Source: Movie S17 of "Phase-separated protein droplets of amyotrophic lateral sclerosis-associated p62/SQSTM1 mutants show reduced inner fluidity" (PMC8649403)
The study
P62 is an autophagy adaptor protein that gathers with ubiquitinated proteins into droplets in cells. The authors express wild-type p62 or mutants linked to ALS, frontotemporal degeneration or Paget's disease of bone, and test partner binding, NRF2 activation, autophagic turnover and droplet properties.

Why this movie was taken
It is one of a series of ten photobleaching (FRAP) movies, one for wild type and one for each mutant. This one is S349T, a Paget's disease mutation in the KEAP1-interacting region. Human Huh-1 cells were transfected with GFP-p62 S349T for 24 h; the grey signal is GFP-p62. One droplet is shown close up. According to the paper, droplets about 1.6 to 1.9 µm across were chosen and their central portion was bleached with a 488 nm laser. The exact frame of the bleach is not stated. Single panel; printed clock in minutes, 0 to 20 min; scale bar 1 µm.

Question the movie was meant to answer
After part of the droplet is bleached, does the GFP-p62 signal there change over time, and if so how fast and how far?

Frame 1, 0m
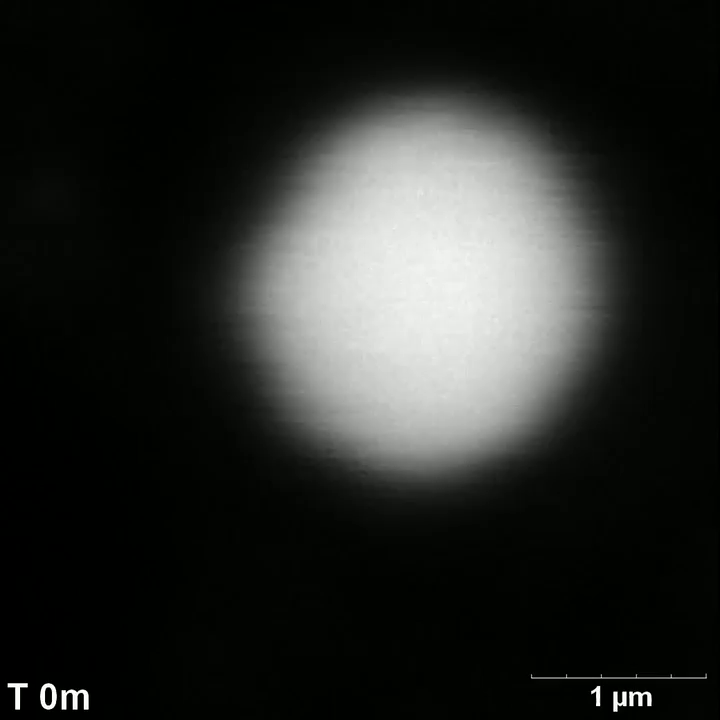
GFP-p62 S349T has condensed into a single, near-spherical droplet in the cytoplasm of a Huh-1 cell, and it appears not yet to have been bleached. From other work, p62 molecules chain into filaments through their PB1 domains, and their UBA domains grip ubiquitin chains on tagged proteins. This many-sided crosslinking pulls p62 and cargo out of the cytosol into a dense phase, which the LC3-interacting region then links to the autophagosome membrane. The neighbouring KEAP1-interacting region holds KEAP1, sparing NRF2 from degradation, and phosphorylation of S349 strengthens that grip. Replacing this serine with threonine could therefore alter which partners sit in the droplet, and perhaps how tightly its network is held.

Here p62 fills the droplet, about 2 µm across, without a dark core or hollow, and the surrounding cytosol is almost dark, so p62 is strongly concentrated in the condensate. The softer rim probably reflects optical blur and curvature, not a separate shell. The rounded outline fits a liquid-like body, but a gel that set after rounding would look the same. Bleaching the centre will test this: signal can return only if unbleached p62 moves in from the rim or the cytosol.

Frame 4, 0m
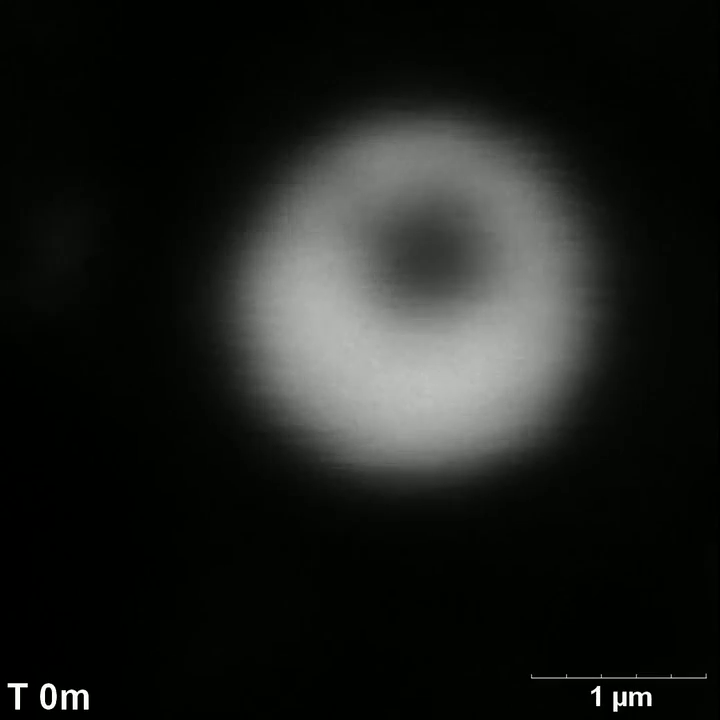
The laser has destroyed GFP fluorescence in a patch inside the droplet, a little off-centre, and unbleached p62 S349T is probably already starting to move into it. The p62 itself should still be there; only its tag has gone dark, and the droplet keeps its size and round outline. The patch falls to about a sixth of its starting signal, reaches about a quarter within the next third of a minute, and its edge softens, so at least some of the p62 appears mobile within a minute.

The bleach also costs the rest of the condensate. Between the last bright image and the first bleached one, the far side already loses roughly a fifth of its signal and the droplet as a whole about a quarter, before the patch has had time to fill. Bleaching light spreading through the droplet is the likely cause, because p62 this slow could hardly have mixed that far in one interval. Less bright p62 is therefore left to refill the patch, and full mixing alone could not restore the starting brightness.

After that drop, the far side dims only by a few per cent more. Exchange with the patch or imaging-induced bleaching could explain this, and GFP recovering from a reversible dark state or a small focus shift could mimic the early gain. Most of the lost signal is still missing, so the p62 network has not mixed freely at this scale.

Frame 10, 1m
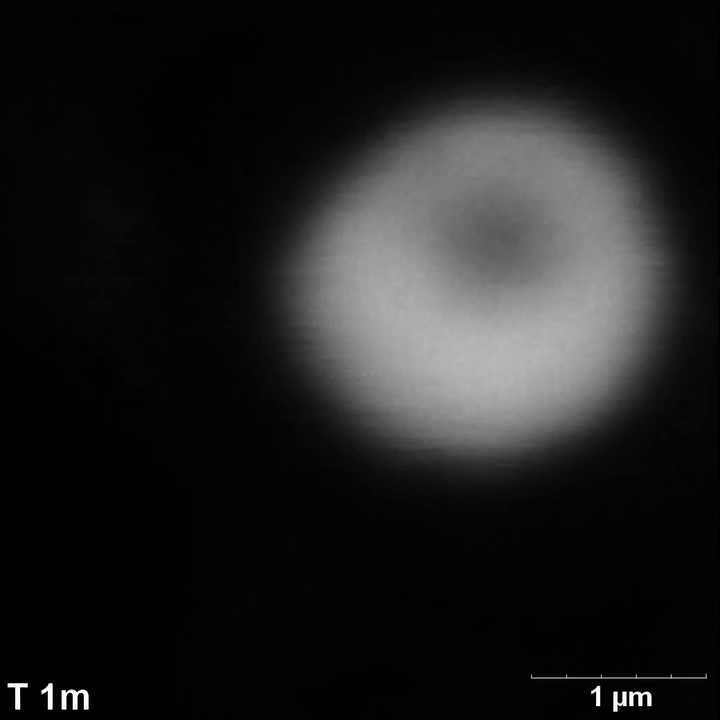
Unbleached p62 S349T keeps moving into the bleached zone, so the condensate is mixing internally, but slowly. The patch brightens step by step through this minute and its border spreads into a broad gradient, while the brightest p62 on the far side dims a little. This pattern fits diffusion from neighbouring parts of the droplet. A steady gain lasting this long also makes a brief GFP dark state or a single focus shift less likely as the main cause.

A free protein would cross a gap this size, roughly half a micron, in well under a second. p62 is probably held back by PB1 chains and ubiquitin-bound cargo, advancing only as individual contacts break and re-form. The patch remains clearly darker than its surroundings, so recovery is incomplete and any immobile fraction cannot yet be judged.

The droplet shifts a few tenths of a micron and carries the patch with it, through cytoplasmic movement or stage drift; the patch keeps its off-centre place, so there is no obvious rotation or stirring.

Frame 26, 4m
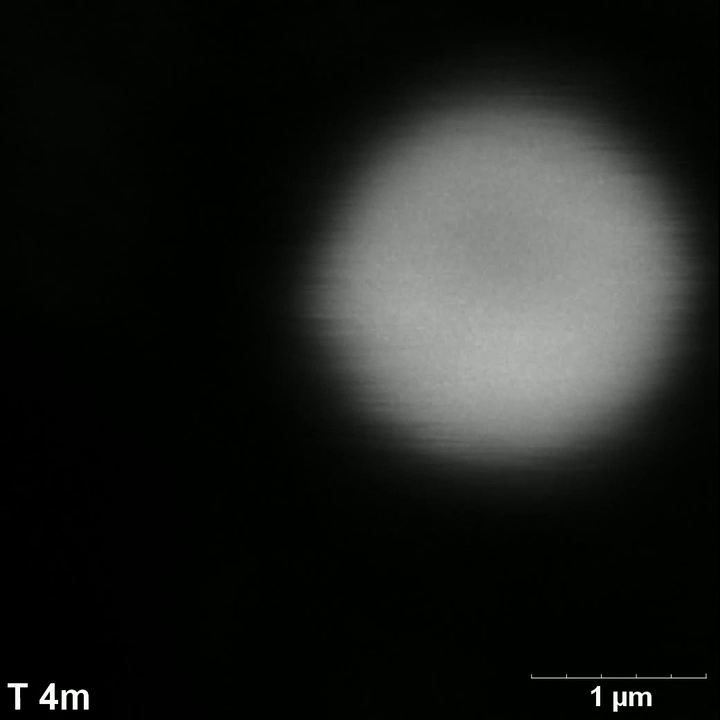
Bright and bleached p62 S349T molecules have now mixed through most of the droplet, so much of the p62 network can rearrange within minutes. The bleached zone fills fastest up to about 2 min, then more slowly as the concentration difference driving exchange shrinks; measured against the far side, half of the original contrast is gone after about 1.5 min. By 4 min only a broad shadow remains, still nearly a fifth dimmer than the far side, which has itself dimmed a little. A large fraction locked in place would have left a distinct dark spot, so any immobile pool near the patch is probably small.

The pace of filling implies diffusion of roughly 0.0005 µm²/s, good to about a factor of two and probably set by p62 contacts breaking and re-forming. The remaining slope from the bleached half to the far half fits the longer trip across the whole droplet.

The droplet briefly looks egg-shaped, then rounder again. This could be a liquid-like body yielding and relaxing, but movement during scanning would distort it similarly.

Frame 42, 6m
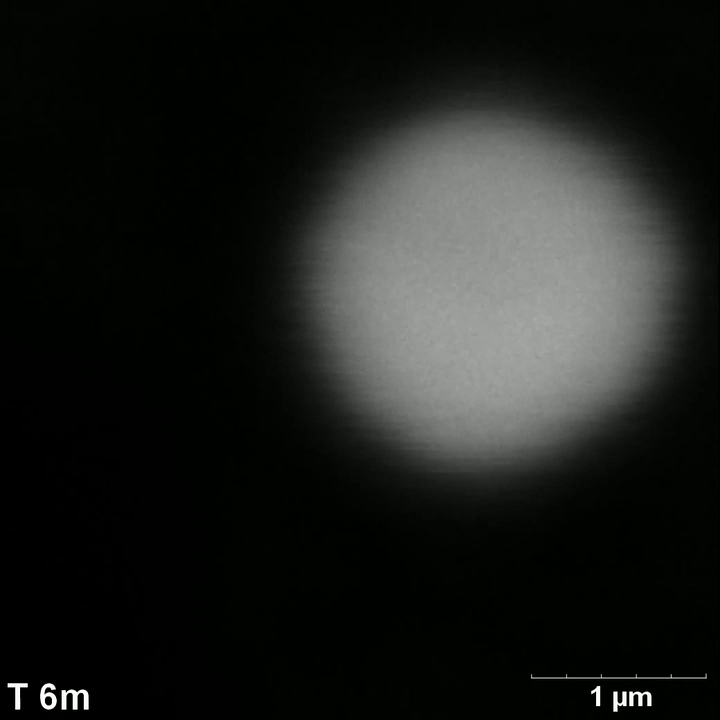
Mixing of p62 S349T is now close to complete across the whole condensate. The last shadow at the bleached site fades into its surroundings, and the slope from the bleached half to the far half flattens, leaving only a weak difference of about 7% by 6 min. The slope has been fading with a time constant of about four minutes, which across a 2 µm droplet corresponds to roughly 0.001 µm²/s. That is at least as fast as the early filling implied, so diffusion over a longer distance can account for this slow final phase and there is no need for a separate, stickier p62 pool.

With the cytosol still nearly dark, p62 is probably being shared out within the droplet rather than replaced. The far side now loses more than the bleached side gains, and the whole droplet dims by a few per cent, so imaging-induced bleaching probably adds to the mixing. The final brightness should therefore stay below the pre-bleach level even if all of the p62 is mobile.

The droplet wanders about half a micron and returns while its dimmer half keeps facing the same way, so tumbling did not erase the pattern.

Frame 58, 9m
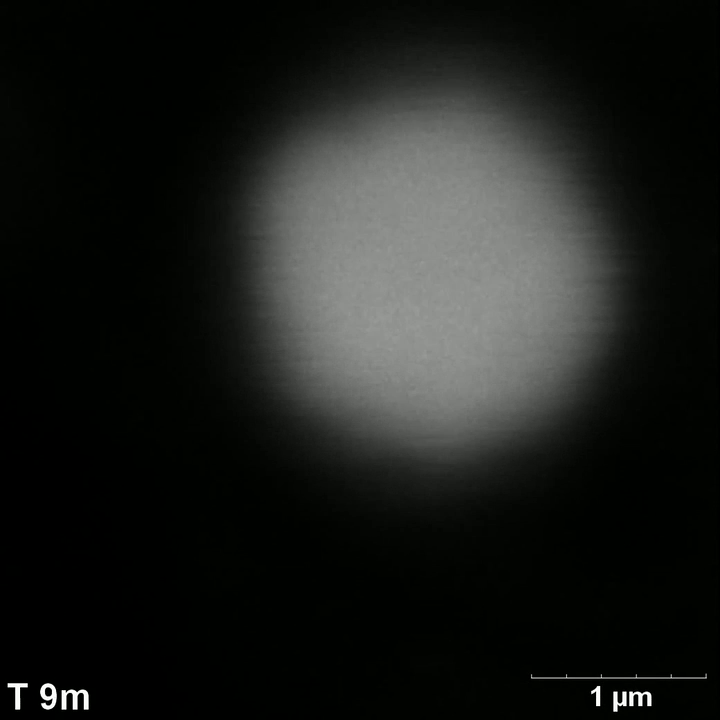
Internal mixing of p62 S349T has essentially run its course. The weak slope between the formerly bleached half and the far half, still detectable around 8 min, is almost gone by 9 min, and no dark remnant marks the bleach site. Any p62 locked in place there must be a small fraction, although optical blur could hide a very small one.

The whole condensate is now slightly dimmer than at 6 min. Mixing only redistributes bright molecules, so it cannot explain a loss everywhere; repeated imaging probably bleaches more GFP, and the softer rim suggests that the droplet has also drifted slightly out of focus. Net p62 loss is less likely, since the droplet keeps its width and the cytosol stays dark.

The outline becomes faintly angular as the droplet wanders. Nearby structures could be pressing on a soft condensate, but movement during scanning could produce the same shape.

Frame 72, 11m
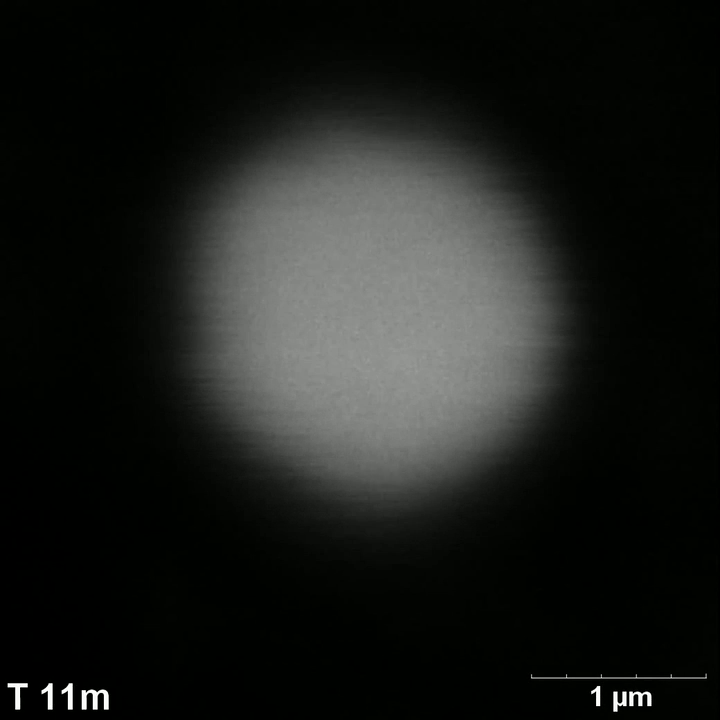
The p62 S349T droplet has reached an even internal distribution. Bright and bleached molecules are probably still trading places, but once they are evenly mixed this exchange no longer changes the pattern. The interior stays nearly uniform from 9 to 11 min, with no dark remnant returning. The faint shading that remains no longer points consistently away from the bleach site, so focus or curvature can explain it.

Overall brightness falls only by another two or three per cent over these two minutes, less than between 6 and 9 min. Slow imaging-induced bleaching probably continues, and the faster loss before 9 min probably also included defocus, because the rim softened then. The signal does not climb either, which fits little net supply of fresh p62 from the dark cytosol.

The condensate keeps its width of about 2 µm while wandering roughly 0.4 µm, so it shows no sign of growing, dividing or being cleared by autophagy. Its outline alternates between slightly angular and rounder, which could reflect soft deformation, but motion during scanning remains an equally good explanation.

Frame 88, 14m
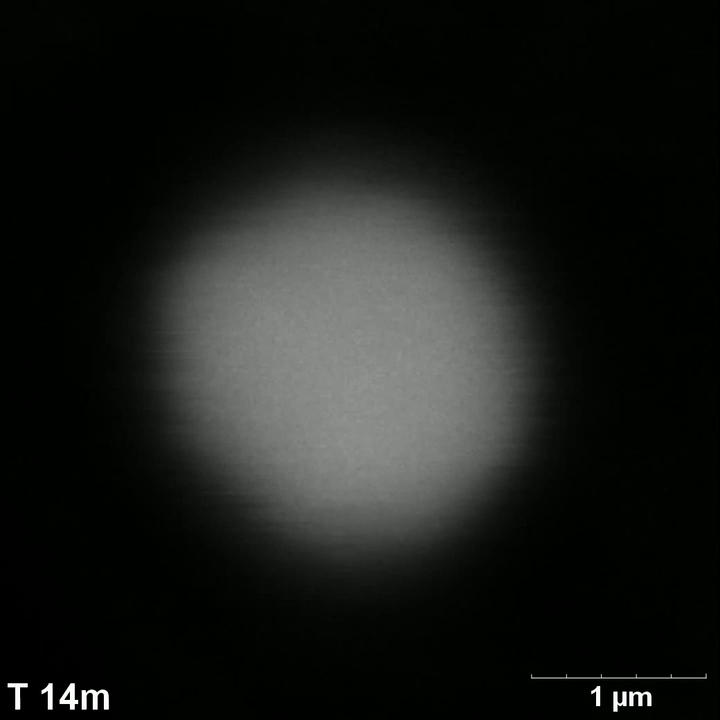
The p62 S349T condensate stays evenly mixed: its interior shows no dark remnant from 11 to 14 min, while the whole droplet grows dimmer by another three or four per cent. p62 molecules are probably still swapping partners, but with the bleached ones evenly spread, that exchange is now invisible. A slow loss shared by the whole interior fits imaging-induced bleaching. The absence of a slow second rise supports the view that little new GFP-p62 arrives from the cytosol, although a small supply could be hidden beneath that loss.

The droplet keeps its width of about 2 µm while wandering up to half a micron. Its outline is often flattened along the same flank, then rounder, then flattened again by 14 min. A return to the same side hints at a neighbouring organelle or filament pressing on a soft body, but repeated drift during scanning could skew it alike. Mobile p62 therefore shows that the network rearranges inside; the changing shape alone does not show that it flows like a liquid.

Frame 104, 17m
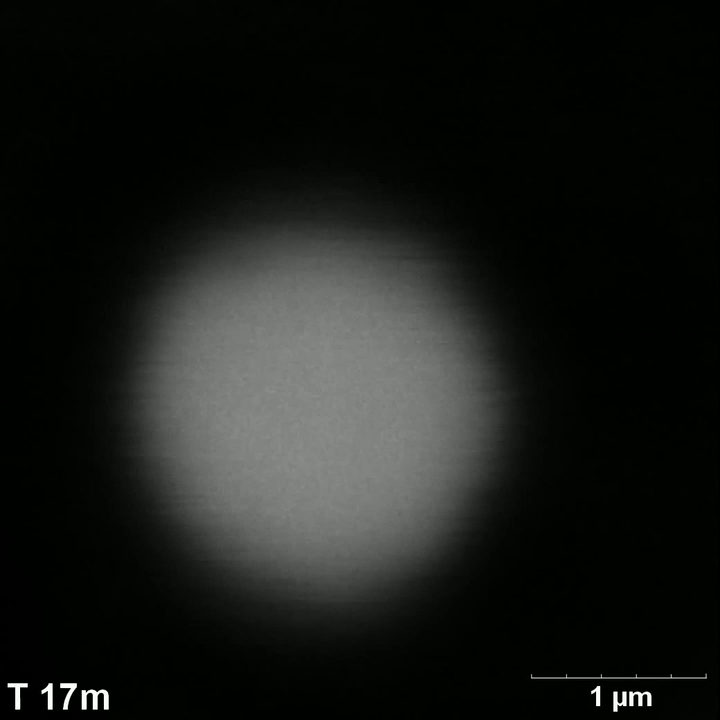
The p62 S349T condensate remains well mixed: its interior stays even from 14 to 17 min, with no dark remnant and no second rise. A rigid network would have kept the bleach mark, so p62 contacts must have been reversible enough to erase it, and nothing here suggests that the protein has since sorted into separate zones. The movie cannot tell whether the network is still as mobile now, because exchange between evenly mixed molecules leaves no trace.

The droplet loses about another 5% of its brightness over these three minutes, while one side of its rim stays soft. Slow imaging-induced bleaching, with some defocus, probably explains this better than p62 leaving, since the width holds near 2 µm and the cytosol stays dark.

The flank that was flattened at 14 min, and still is shortly afterwards, becomes rounder by 16 to 17 min as the droplet moves about half a micron. Surface tension rounding a soft body once a neighbour moves away would fit, but less distortion during scanning would look the same.

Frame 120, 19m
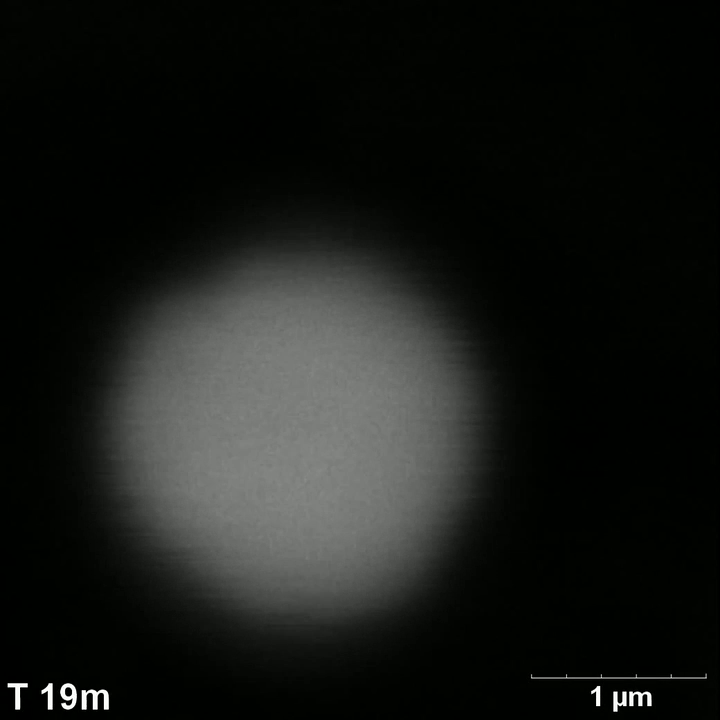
The p62 S349T condensate ends this interval as it began, evenly mixed and at its plateau: no dark remnant or second rise appears from 17 to 19 min, and any further dimming is slight enough to be defocus or imaging-induced bleaching. Its width stays near 2 µm and the cytosol stays dark, so it shows no sign of dissolving, growing or being cleared by autophagy.

Its outline keeps changing as it wanders a few tenths of a micron, with flattening on different sides within a minute or so. This weakens my earlier idea of a neighbour pressing on one flank and makes motion during scanning the more likely cause, though brief soft deformation remains possible.

Taken together, most visible exchange of p62 was over within about 4 min, with the last slope gone by about 9 min. S349T therefore leaves p62 contacts reversible; whether it changes their speed needs the wild-type movie.

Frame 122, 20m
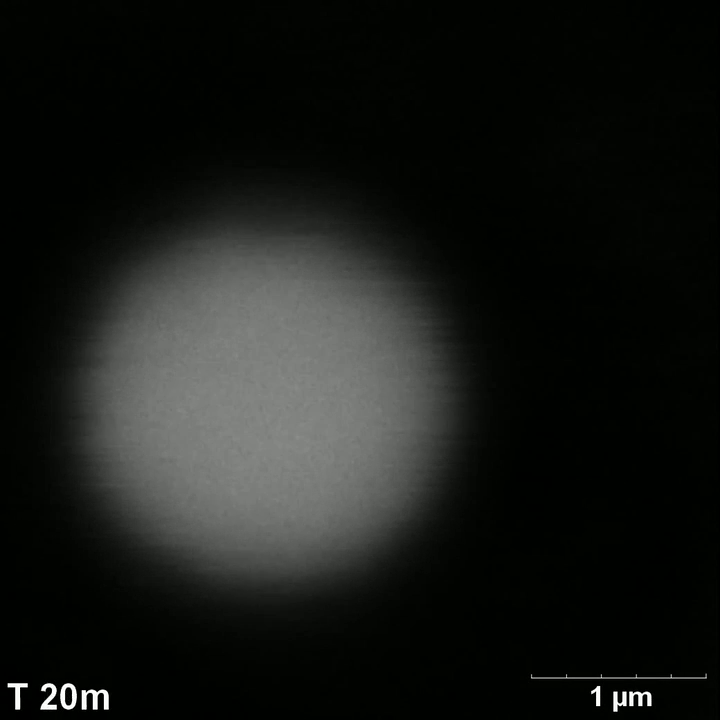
The p62 S349T condensate finishes the movie still evenly mixed. From 19 to 20 min its interior shows no dark remnant, second rise or clear dimming, and it keeps its width near 2 µm as it shifts about 0.2 µm. The flattened flanks are rounder again within this minute, which fits scanning distortion or brief soft deformation equally well.

The even interior has now lasted about 11 min, and the former bleach site matches the far side to within a few per cent, so any p62 held immobile there must be a very small fraction. Over the same 11 min the whole droplet lost about an eighth of its brightness, most simply through imaging-induced bleaching, with little visible supply from the cytosol to offset it.

My last note credited this reversibility to S349T p62 alone, but Huh-1 cells may also contribute their own untagged p62 to the network. The recovery also reports only GFP-p62. From other work in these cells, GFP-KEAP1 in p62 bodies recovered several times faster than GFP-p62 (PMC7782522), so KEAP1 or ubiquitinated cargo in this droplet could be moving at a different pace, unseen here.

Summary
GFP-p62 S349T forms a condensate just under 2 µm across, far brighter than the cytosol. From other work, PB1 chains and UBA–ubiquitin contacts build such networks. Early in minute 0 the laser darkens an off-centre patch to about a sixth of its signal, and the whole droplet loses about a quarter at the same moment, the far side roughly a fifth. Unbleached p62 starts to enter the patch within that minute. Half of the contrast with the far side is gone by about 1.5 min and about four-fifths by 4 min; by about 9 min the shadow and the slope across the droplet are almost gone. This fits bright and bleached molecules mixing inside the droplet as contacts break and re-form. From 9 to 20 min the interior stays even. From about 4 min to the end the droplet dims by roughly 1.5% per minute, most simply through imaging-induced bleaching, with defocus adding to it at times. The droplet keeps its width and is not visibly cleared.

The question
Yes, the signal changes: the bleached zone brightens within the first minute, is largely filled by about 4 min, and matches its surroundings by about 9 min. The movie answers clearly that p62 S349T is mobile. "How far" depends on the reference. Against the far side, the patch recovers to within a few per cent, so little p62 is locked in place. Against its own pre-bleach level, it reaches only about 60%, because the bleach removed about a quarter of the whole droplet's signal, imaging removed more, and little came in. A corrected half-time or mobile fraction needs an unbleached droplet in the same field. The wild-type droplet in the companion movie fills its patch at a broadly similar relative pace but regains about nine-tenths of its starting brightness. It changes shape and focus as it does so, and one droplet of each kind cannot establish a mutant effect.

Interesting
First, p62 mixes inside while the cytosol supplies little visible signal. The total barely rises after the bleach here, whereas it rises clearly in the wild-type and T350A movies. Exchange across the boundary may be slower in this droplet, dissolved GFP-p62 may be scarcer, or imaging-induced bleaching and focus may hide it. I am moderately sure of the internal mixing and unsure of the cause of the difference; comparing half-droplet with whole-droplet bleaching, an approach that separates internal mixing from outside exchange (PMC9758202), would test it.

Second, the patch filled before the slope across the droplet faded, which suggests diffusion slowed by binding, roughly 0.0005–0.001 µm²/s, with no need for a separate slow pool. My confidence is low to moderate, since dimming, focus changes and mixing above and below the imaged plane interfere. Earlier work on GFP-p62 in the same cell line found recovery over about 9 min and called the bodies gels (PMC7782522), so slow but nearly complete mixing does not by itself make this a simple liquid. Varying the bleach-spot size would help: diffusion-limited recovery slows with spot size, whereas binding-limited recovery should not.

Third, while its dimmer side was visible, to about 6–8 min, the droplet wandered by up to about 0.6 µm yet that side kept facing nearly the same way. Cytoskeleton, membranes or crowding may restrain rotation. I am unsure, because stage or cell drift would also translate it without turning it. Tracking a bleached stripe alongside labelled actin, microtubules and ER, with and without depolymerising drugs, would test this.

